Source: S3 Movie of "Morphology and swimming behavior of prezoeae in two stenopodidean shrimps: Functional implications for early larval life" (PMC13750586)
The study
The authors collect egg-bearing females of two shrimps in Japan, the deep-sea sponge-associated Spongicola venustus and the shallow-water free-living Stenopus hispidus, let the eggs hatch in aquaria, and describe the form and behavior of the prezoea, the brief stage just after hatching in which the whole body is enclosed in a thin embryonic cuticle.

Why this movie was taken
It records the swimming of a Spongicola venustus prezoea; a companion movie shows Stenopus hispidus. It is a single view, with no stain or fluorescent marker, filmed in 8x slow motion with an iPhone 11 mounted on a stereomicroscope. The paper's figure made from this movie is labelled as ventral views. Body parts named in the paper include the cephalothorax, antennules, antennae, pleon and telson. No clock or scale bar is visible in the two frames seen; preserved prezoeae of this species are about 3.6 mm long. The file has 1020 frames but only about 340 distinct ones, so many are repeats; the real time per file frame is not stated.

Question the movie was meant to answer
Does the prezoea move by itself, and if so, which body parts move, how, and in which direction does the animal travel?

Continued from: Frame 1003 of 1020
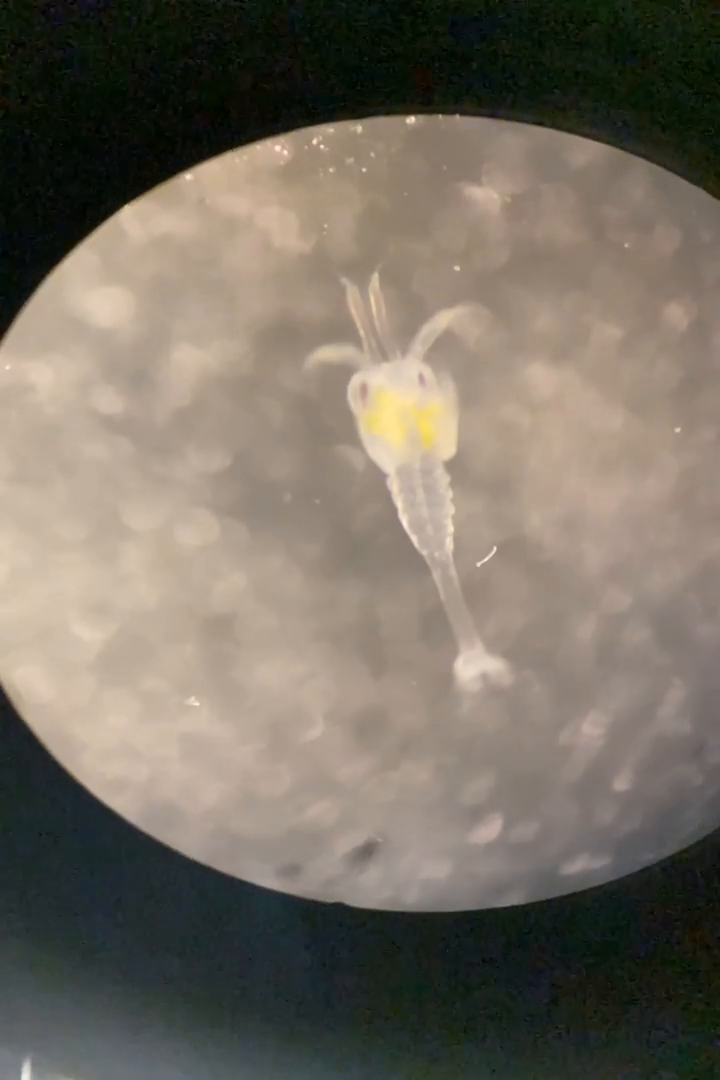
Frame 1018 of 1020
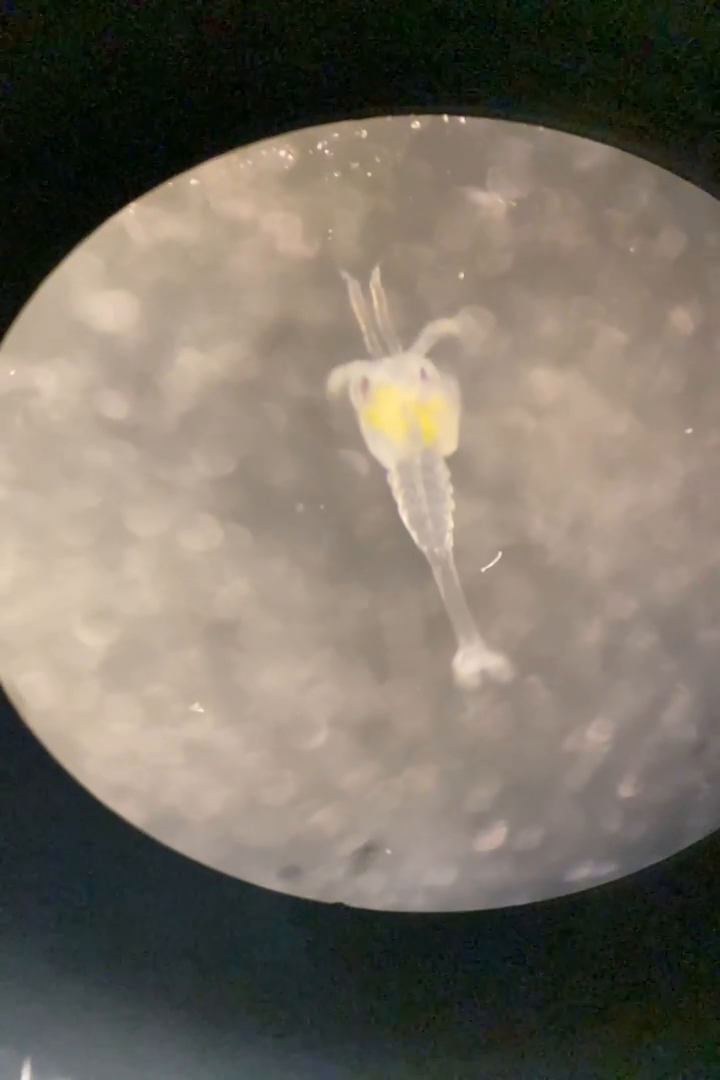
The prezoea makes one more paired antennal sweep and is partway through the forward swing, gaining about 3% of its body length (antennules excluded) headfirst over the dish. Most of that comes as both antennae move from forward reach to outstretched and back-curved; once they start forward, the body stalls and begins to slip back. Their bases lead while the tips trail, and one antenna draws into a short hook beside the eye, so a bent return probably cuts drag. The cycle is nearly finished in 15 file frames, so the beat is not slowing even though each sweep now yields little.

The heading holds steady, so thrust is probably well balanced. The pale blade beside the rear cephalothorax again stays with the dish while the larva moves ahead, as background would.

To the end, the antennae visibly row the larva headfirst, while antennules, pleon and telson add no stroke.

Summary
The *Spongicola venustus* prezoea rows itself headfirst with its paired antennae. Antennal muscles, probably driven by a rhythmic nerve circuit, sweep both antennae back from forward reach to beside the cephalothorax. Each sweep usually gains about 3–9% of body length (antennules excluded) over the dish. The forward swing stalls the body or costs up to about 5%, as water drag quickly damps its motion. The antennae are long in the sweep and bend into a hook on the return, base leading and tip trailing, which probably cuts drag. About 51 beats, averaging 20 file frames each (range about 16–24), carry the larva some 2.3 body lengths.

Rowing is present from the start, though net progress is small until about frame 80. From about 200 to 640 the larva turns one way by roughly 40°, 2–3° per sweep at its most regular, and gains most per sweep at about 540–740. The heading nearly holds at 655–718, then turns back by nearly 50° to about 967, fastest at 838–871, and steadies by 1003–1018. The body is visibly rolled through much of the later turning and levels by the end. Uneven left-right thrust probably turns it, with moving water contributing later.

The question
Yes: this prezoea moves by itself. Its antennae beat together, forward and back, and it travels headfirst. The antennules point ahead, and the pleon and telson trail without a flexion stroke. A small limb on one flank, seen at about 750–960 when the body is rolled, shifts slightly with each beat, but nothing shows that it adds thrust. The movie answers this clearly, because forward gain is locked to the backward sweeps and much of the turning steps with them, which drifting water alone would not produce. Frames 187, 352–415, 718 and 790–811 show it best. It answers only partly how each stroke works: a single view foreshortens the antennae, and although at least ten distinct images sample each beat, the fast sweep is blurred. True speed and beat rate cannot be given without the playback timing, and one larva cannot show what is typical.

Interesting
1. The larva turns both ways without a tail stroke (200–640, then 750–967). It may steer by unequal antennal thrust, as some copepod nauplii do with slightly asymmetric strokes (PMC3480368), or the imbalance may be uncontrolled. Because the body also rolls, part of the turn may be pitching seen obliquely. I am fairly sure of the stepwise turning, unsure of control. Test: film from two angles in still, particle-seeded water, then present light from either side.

2. The antennae bend on every clearly seen return (11–15, 191–195, 415–419, 1018), and the body slips back then. Copepod nauplii also bend their limbs and can move backward on recovery (PMC3480368). The bend could be passive yielding of a sheathed limb or active flexion at joints; either could give net thrust. I am sure of the bend and its timing, not of its cause. Test: film at high speed, compare with detached antennae moved through water, and image muscles and joints.

3. Gain per sweep varies from about 3% to 13% at a nearly steady rhythm (707–725 against 983–993). Stroke reach or blade angle may set speed more than beat rate does, or the larva may be tiring; water motion and body roll could also contribute. My confidence is moderate for the variation, low for its cause. Test: track many larvae in three dimensions until they moult, relating stroke arc and beat rate to speed.

